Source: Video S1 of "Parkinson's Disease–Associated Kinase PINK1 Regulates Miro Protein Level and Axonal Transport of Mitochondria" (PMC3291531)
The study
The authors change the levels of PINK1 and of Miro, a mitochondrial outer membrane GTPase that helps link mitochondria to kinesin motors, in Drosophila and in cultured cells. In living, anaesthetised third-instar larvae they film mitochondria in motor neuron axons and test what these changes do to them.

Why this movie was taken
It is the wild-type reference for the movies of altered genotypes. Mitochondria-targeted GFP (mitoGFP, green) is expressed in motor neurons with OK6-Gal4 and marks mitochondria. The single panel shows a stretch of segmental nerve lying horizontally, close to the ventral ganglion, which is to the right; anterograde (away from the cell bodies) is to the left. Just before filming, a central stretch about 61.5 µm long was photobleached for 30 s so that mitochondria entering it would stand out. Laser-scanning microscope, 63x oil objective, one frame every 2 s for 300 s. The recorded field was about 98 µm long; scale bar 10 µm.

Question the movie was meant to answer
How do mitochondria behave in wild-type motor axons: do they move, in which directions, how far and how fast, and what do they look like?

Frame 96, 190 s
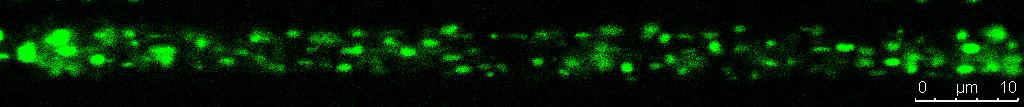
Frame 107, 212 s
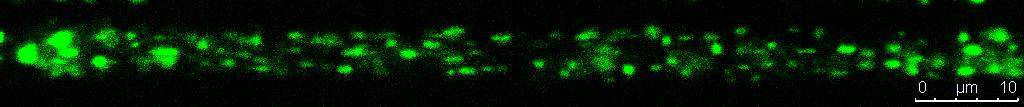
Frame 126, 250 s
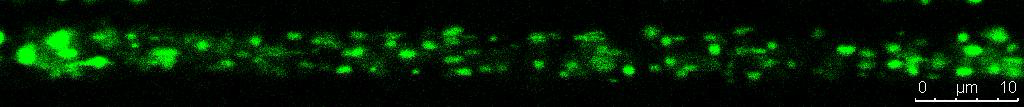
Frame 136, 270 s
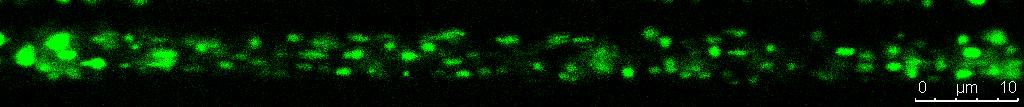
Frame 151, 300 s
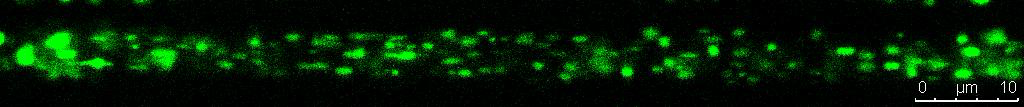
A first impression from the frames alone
A retrograde mitochondrion stops for nearly a minute away from any obvious neighbour, then restarts in the same direction. Seen (notes): a small mitochondrion runs about 9 µm toward the ganglion at about 0.65 µm/s (214-228 s), halts just past a resident until about 282 s, then covers about 7 µm in 8 s. Known: dynein can be switched or tethered, and calcium acting on Miro can arrest mitochondria. Inference: the cargo kept its direction through a long stop, so its directional state (bound adaptors and motors) may outlast the arrest. That looks more like a brake or tether than a fresh choice between motors. 'Docked' and 'moving' may then be states one organelle switches between within a minute.

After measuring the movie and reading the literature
Mitochondrion stops 54 s, then continues same way
In a fly nerve, one small mitochondrion travelling toward the cell body stops for about 54 seconds and then sets off again in the same direction, which is real but is the ordinary stop-and-go behaviour already described for axonal mitochondria.

What cannot be tested comes first: the cause of the stop. The movie has no label for motors, calcium or microtubules, there is one wild-type larva, and it holds one such event.

The event is real. A small mitochondrion runs toward the ganglion, passes a bright resident, halts at 228 s, stays until 282 s, and leaves in the same direction. It came in at 0.62 um/s and left at 0.83 um/s. The pause site is dark before (35.9), bright throughout (92.5) and dark after (36.7), and the spot jitters little more than a docked neighbour (0.076 versus 0.053 um). I put one and the same organelle at about 95%. Brightness at its final stop did not match, but the background there is contaminated, so it decides nothing.

Two details need correcting. A dim patch lies under 1 um away in projection, so it is not clearly free of neighbours, and after a 7 um run it halts again near another resident.

To go beyond hand-picked examples I searched four drift-corrected movies for stops, without regard to exit direction. The search found this event and six other clear retrograde stops, in PINK1-OE (1), Miro-RNAi (2, one organelle) and Fis1-OE (3). All 7 of 7 restarted the same way. Against this, Miro-OE shows a mitochondrion that arrives retrogradely, stops and later runs anterogradely, and one PINK1-OE stop that I had counted had to be withdrawn because a second mitochondrion arrives before the exit. Entry and exit were judged by eye, and only one of these stops is wild type.

The interpretation is partly supported. That one organelle can be stopped and moving within a minute is seen. That its direction is stored through the stop is likely but inferred. A brake or tether cannot be told from an obstacle or a track end.

The source paper measures flux, net velocity and length, not restarts; its PINK1-OE kymograph in Fig 3B plots stops of this kind without comment. The idea is in print: fly motor-axon mitochondria are classed by dominant direction 'despite pauses and brief reversals' (PMC5436889), and zebrafish mitochondria keep direction after at least 77% of pauses (PMC6579510). The same zebrafish paper finds a change of direction in 56% of pauses beyond 20 s, which goes against the strong claim. Whether fly retrograde mitochondria are more faithful through long stops is the only open point, and a handful of events at 2 s sampling cannot settle it. Genuine, but ordinary.

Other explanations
1. Obstacle or track end holds it. For: it slows past the resident, stops by a dim patch and again near another resident; zebrafish pauses cluster at stationary mitochondria and at fixed free sites. Against: many axons overlap, so neighbours may be in other axons. About 45%; compatible with retained direction.
2. Molecular brake or tether (calcium/Miro, syntaphilin-like). For: immobility close to that of a docked resident; static anchoring stalls both motors in vitro (PMC10011603). Against: nothing in the movie reports it; a stop like this also occurs in Miro-RNAi, though knockdown is not absence. About 35%.
3. Fresh motor choice that came out retrograde. For: n = 1 here; S5 reversal; in zebrafish 56% of pauses >20 s involve a change of direction. Against: 7 of 7 searched stops kept direction. About 15%.
4. Two different mitochondria. For: dense nerve, 2 s frames, and such an ambiguity was found at S2 x 344. Against: site empty after f142 and no second arrival near then. About 5%.
5. Focus or display artefact. Residents stay constant while this spot moves. Under 2%.

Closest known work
PMC6579510 (opened), zebrafish sensory axons in vivo, nearest: same - single mitochondria persist in direction after pauses (>=77%), pausing at residents and at fixed free sites. Differs - pauses mostly seconds; those >20 s involved a direction change in 56% (n = 97), against the persistence claim for long stops. Its direction changes often involve slow sub-um states that 2 s frames would hide, so the numbers are not directly comparable.
PMC5436889 (opened), Drosophila third-instar motor axons: same preparation; mitochondria sorted by dominant direction 'despite pauses and brief reversals'; pause time and run length measured. Direction as a function of pause length not seen in passages read.
PMC10011603 (opened): reconstituted TRAK complexes; syntaphilin as static anchor. Mechanism only, in vitro.
PMC7186335 (opened): fly axon mitochondrial kymographs. PMC3215736: abstract only. PMC1415296: tried, not in the open collection.
Left as new: only direction after 20-70 s stops in fly retrograde mitochondria, untested beyond a handful.

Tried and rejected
Simple maximum tracking lost the mover near residents; montage positions used. Photometry at the final stop rejected (contaminated reference). Swap with a resident rejected by the empty site. S2 x 344, which I first counted, is withdrawn: a second mover reaches it at about f99 and the exit cannot be assigned. The S4 x 203 stop was checked frame by frame and kept; part of its small backward drift may be stage drift. S6 x 470 and the S5 V at x 405 have overlapping tracks and are not counted. Most search hits were slow anterograde movers, not stops. Tests that could not be run: calcium or motor imaging, photoactivated single organelles, a second wild-type movie, an unbiased reversal rate (the search needs a flat stop, was run on four movies, and only the top-ranked candidates were viewed).

